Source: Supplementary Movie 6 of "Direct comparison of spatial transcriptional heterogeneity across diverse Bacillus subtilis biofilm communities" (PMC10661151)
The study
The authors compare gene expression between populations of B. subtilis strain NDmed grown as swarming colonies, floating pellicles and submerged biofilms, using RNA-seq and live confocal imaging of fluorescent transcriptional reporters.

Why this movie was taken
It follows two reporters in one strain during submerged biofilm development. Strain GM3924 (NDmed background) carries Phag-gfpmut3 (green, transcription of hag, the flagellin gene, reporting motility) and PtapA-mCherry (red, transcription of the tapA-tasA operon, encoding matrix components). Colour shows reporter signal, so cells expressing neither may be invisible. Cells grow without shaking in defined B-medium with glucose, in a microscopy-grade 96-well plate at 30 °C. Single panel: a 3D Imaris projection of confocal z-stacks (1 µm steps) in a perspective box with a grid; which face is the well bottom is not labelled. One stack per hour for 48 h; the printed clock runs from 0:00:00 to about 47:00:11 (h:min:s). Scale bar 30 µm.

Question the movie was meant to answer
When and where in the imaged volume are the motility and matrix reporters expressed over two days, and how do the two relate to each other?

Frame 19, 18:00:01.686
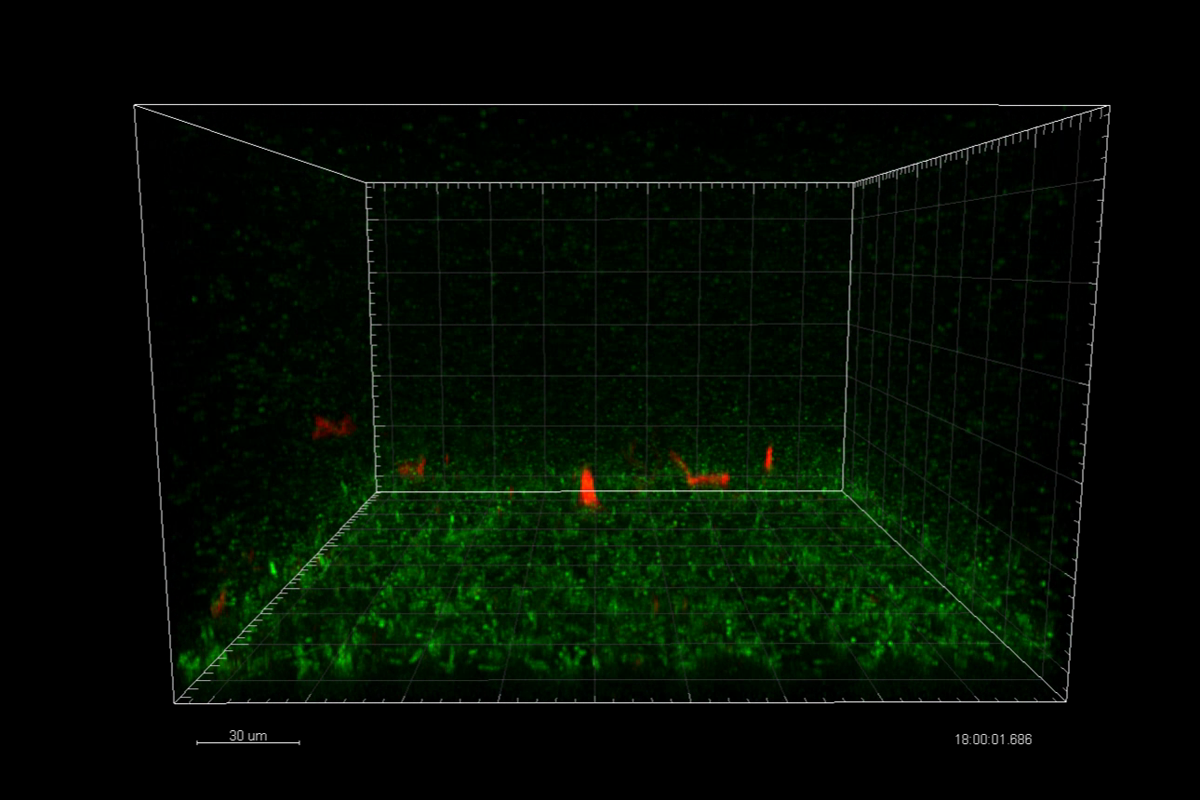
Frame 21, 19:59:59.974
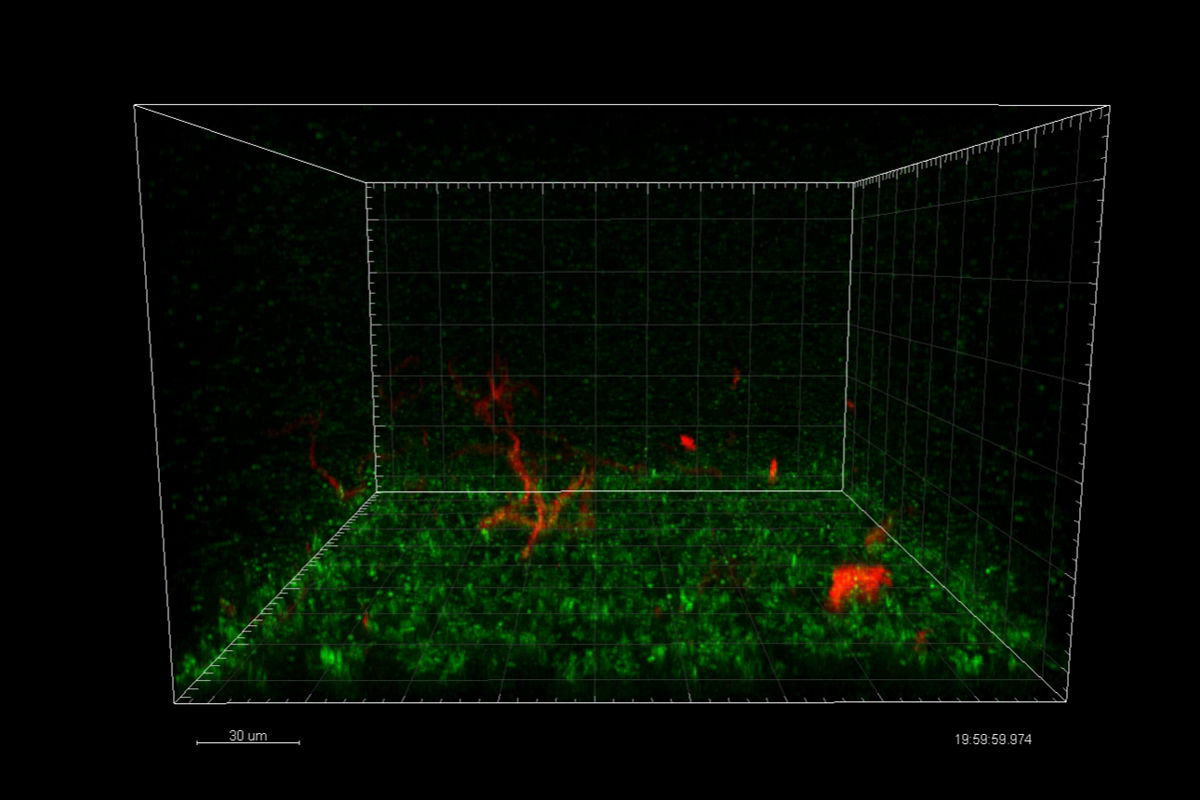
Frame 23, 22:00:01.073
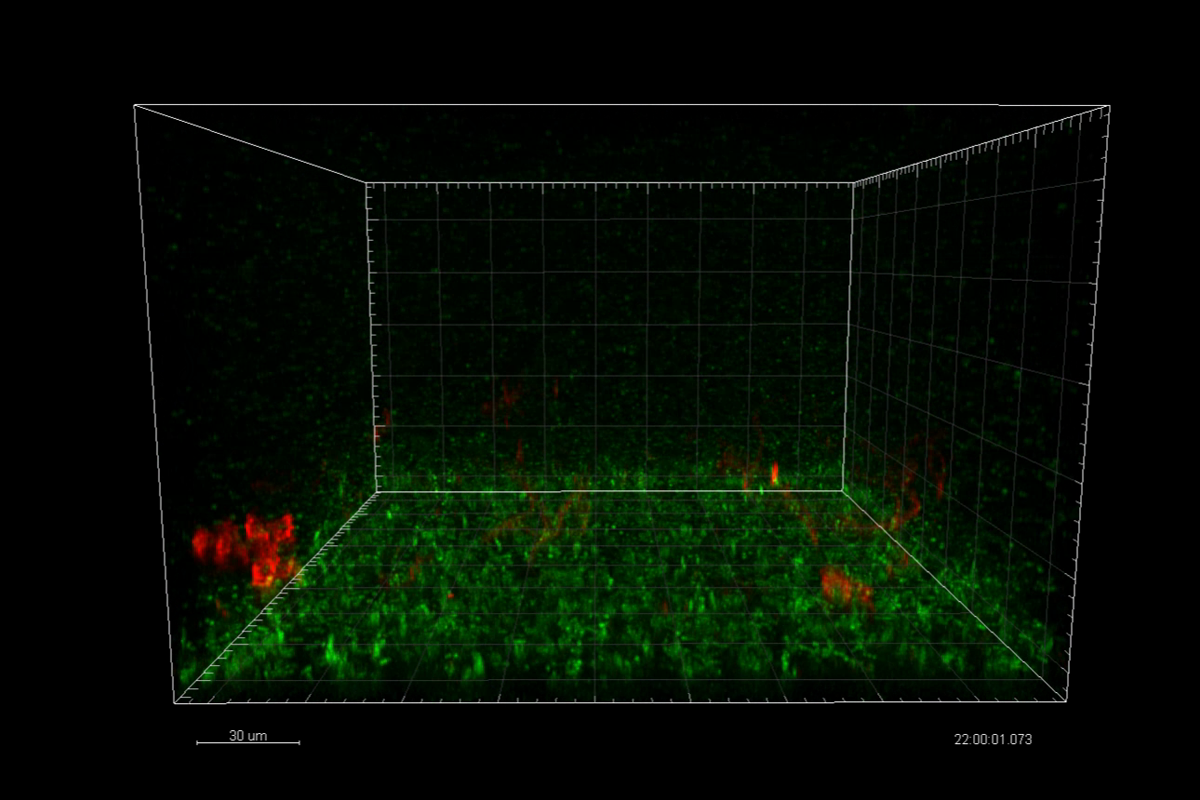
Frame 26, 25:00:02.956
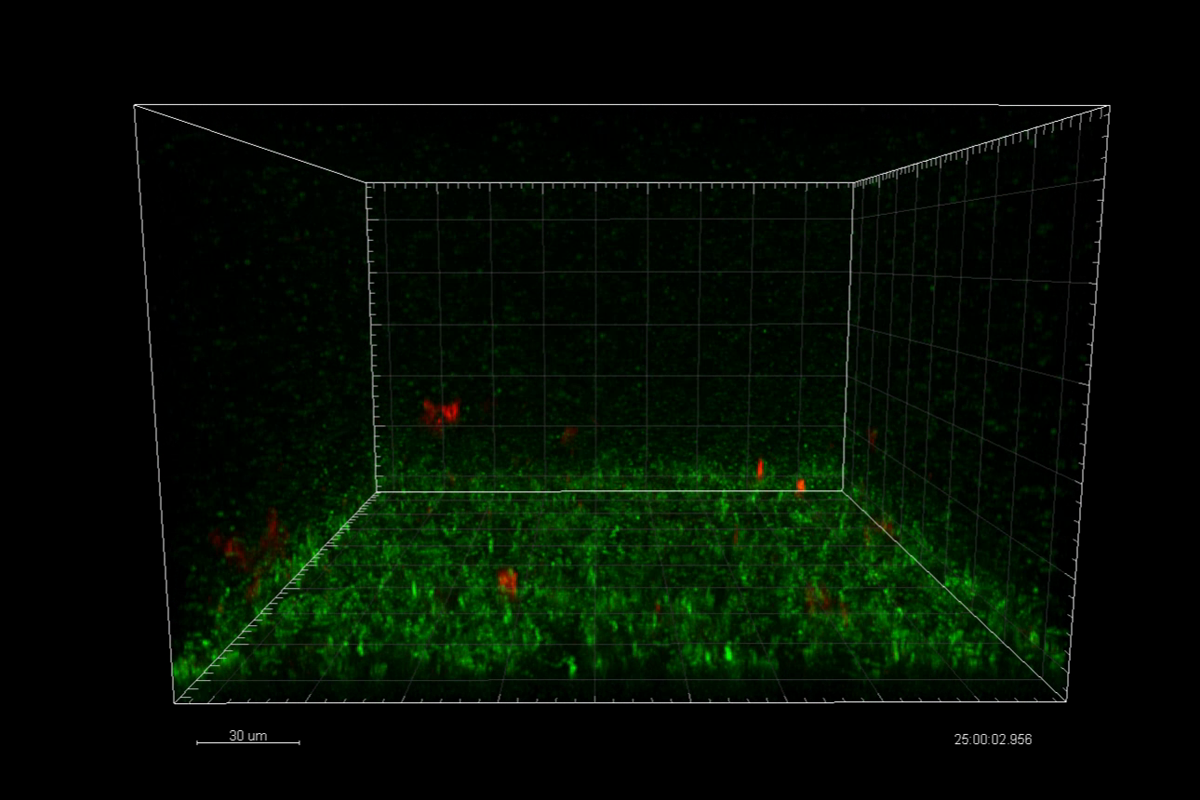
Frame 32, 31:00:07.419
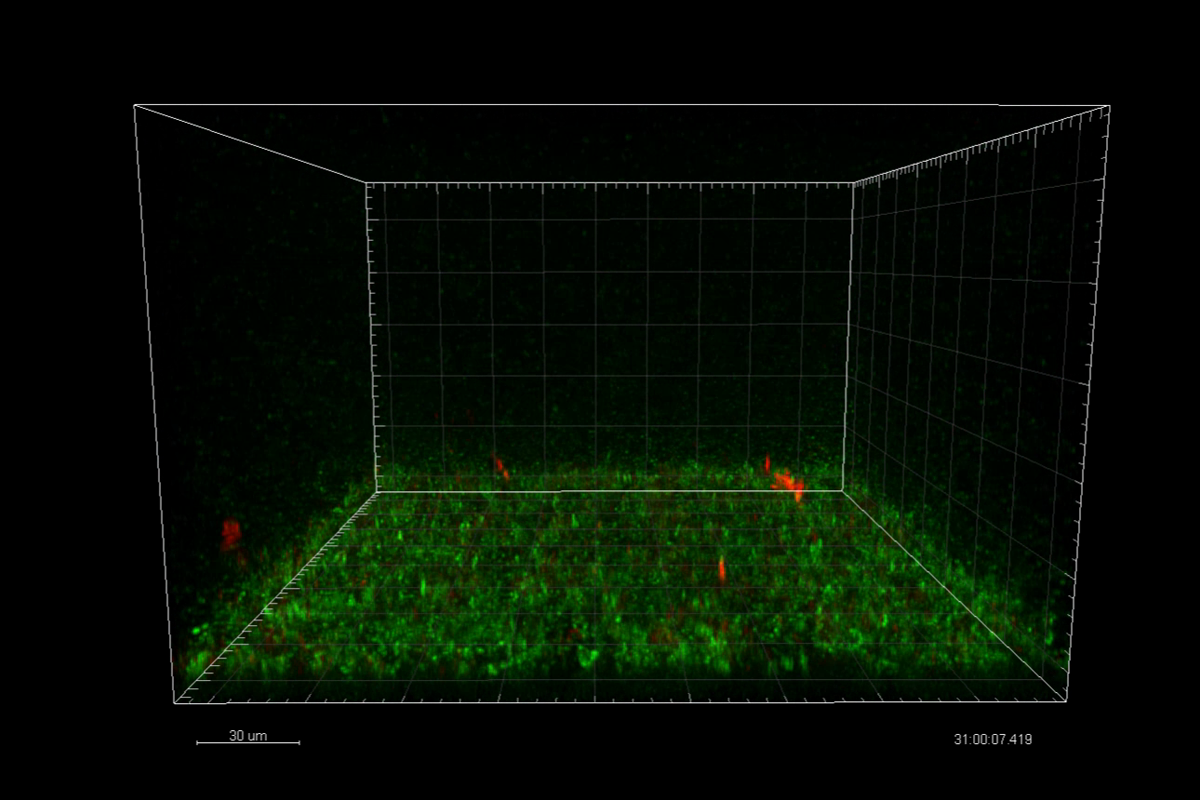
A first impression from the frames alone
Suspended tapA-positive clusters stop drifting and hang in place for hours, suggesting an invisible scaffold in the apparently empty liquid. Through 12 h, floating tapA-positive pieces sit in different places at almost every hourly stack. From about 20 h, pieces clearly above the floor hold position. The upper part of the branching bundle keeps its outline from 20 to 21 h. A cluster at the back left seen at 25 h is still at nearly the same height and place at 28-29 h while it fades, and a smaller piece beside it stays nearly put from 24 to 26 h. Free aggregates in liquid should sink or drift within an hour. An inference is that by about 20 h matrix, DNA or a network of cells expressing neither reporter extends well above the visible layer and traps them. The visible hag layer would then be only part of the biofilm. The notes suggested a tether only for one piece after 39 h, so the earlier and wider change in mobility is unexplained.

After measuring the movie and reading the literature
A few matrix-reporter clumps stay aloft for hours
In one movie, one clump of matrix-gene-expressing bacteria clearly above the visible layer stayed in place for at least three hours, and a few others for one or two, so something unseen probably holds them up, but what it is was not tested.

No test in this well shows what holds the clumps: there is no general stain, bead, mutant or raw stack to examine, and indirect tests in other movies disagree. Several relevant source figures (2, Supp. 12, 13, 15) were left unopened when calls ran out.

What is seen is narrower than the first reader's claim. One tapA-positive clump at the back left keeps its height over frames 26-29 (y 409-413) and is faintly visible in frame 30. Even if placed at the back wall it is 0.25 of box height up, above the green half-height of 0.11-0.13. A small piece holds for three stacks. The left-edge cluster is steady in frames 26-30 but may stand on the layer. The bundle crown's reported hold at 20-21 h looks right by eye but matched at only 0.54.

Across the movie, 16 of 39 piece-hour pairs in frames 19-31 stayed within 12 px, against 8 of 125 in frames 1-13. Those 16 pairs come from 8 objects, and two supply 9. Fixed-position correlation well above the floor rises from 0.12 to 0.47, with chance at 0.14, but some hours in the window are at chance and it falls to 0.03 in frames 39-48. It is a trend in a few objects, not a lasting change of the whole liquid. Crowding by early tapA growth also weakens the comparison.

A clump this size should sink if free, so unseen support is a fair inference. The simplest candidate is biofilm that neither reporter shows. In Movie 10, FM4-64 reveals NDmed material at clump height, almost static at 24-31 h (0.81-0.83, null 0.30-0.35). Movie 5 shows PI signal extending higher than live cells, and the paper reports dead-cell clusters there at 15-24 h.

Other measurements speak against a firm scaffold. Constitutive GFP in Movie 5 is hardly thicker than hag (13-14 against 10.5-14 um on a 15-um grid), and neither GFP nor PI persists much above 0.22 of box height (0.19; nulls 0.14, 0.10). Movie 10 itself is no better than its null at 19-24 h, the bundle's hours. Hag specks at the same heights change every hour. A tether of dimmed chains explains the clumps nearly as well. I put loose unlabelled biofilm at about 50% and a tether at 30%.

The clumps fade faster than a floor landmark, so bleaching alone is not the reason; lysis, dispersal and dilution are unseparated.

Thick NDmed submerged biofilm is known (PMC8003051) and shown in Supplementary Fig. 14. New here is only the hour-scale stillness of a handful of tapA clumps, one clearly aloft.

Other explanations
1. Stalk or tether to the layer by chains that have lost tapA signal: 30%. For: the bundle visibly reaches the layer and chains fade in place. Against: none is seen under the high clump; invisible ones cannot be excluded. It is also an unseen support, so the main reading and this one are not separated by the data.
2. Objects stand on the visible layer and only look suspended: likely for the left cluster; about 10% as the account of all. Against for the high clump: minimum height 0.25 against green half-height 0.11-0.13.
3. The liquid itself becomes viscous: about 5%. Against: hag specks change hourly and late pieces move.
4. Different pieces each hour by chance, or repeated frames, stage or bleaching artefact: under 5%. Against: four-stack track of one recognisable shape, null match rates 0.10 or less, floor landmark fades slowly, green changes hourly.

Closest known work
Nearest opened: PMC10661151 (source). Same movie; already reports dead cells above the film and shows a thick film with general stain. Left as new: only that one to five tapA clumps above the hag layer hold position for hours.
PMC8003051 (opened, keyword passages): NDmed makes highly structured submerged biofilms whose thickness and volume change in matrix and motility mutants; static SYTO9 images, no clump tracking.
PMC7227074 (opened, abstract and passages): eDNA and EPS interconnect B. subtilis biofilm structure; other strain, no suspended clumps.
Search results only, not opened: PMC4175202, PMC3433435, PMC3022735 (thick submerged B. subtilis biofilms); PMC7746683 (unattached aggregates); PMC9112934 (P. aeruginosa cells suspended in alginate gel).

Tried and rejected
A first matching run gave impossible correlations above 1 in flat windows; its null is void, and a check with a noise floor replaces it. Correlation including the near-floor zone showed no epoch effect (0.49, 0.45, 0.43, 0.53, 0.44). My first report said the rise began at 14-18 h; piece counts (4/30 against 8/125) and the >25 px cut do not support that, so it is withdrawn. It also gave the left cluster eight hours of kept outline; matching supports only frames 26-30. Heights in micrometres depend on a 15 or 20 um grid and remain unsettled; box fractions are used. Movie 10 is display-saturated and coarse-textured, which inflates persistence; Movie 5 is fine-textured, which lowers sensitivity.

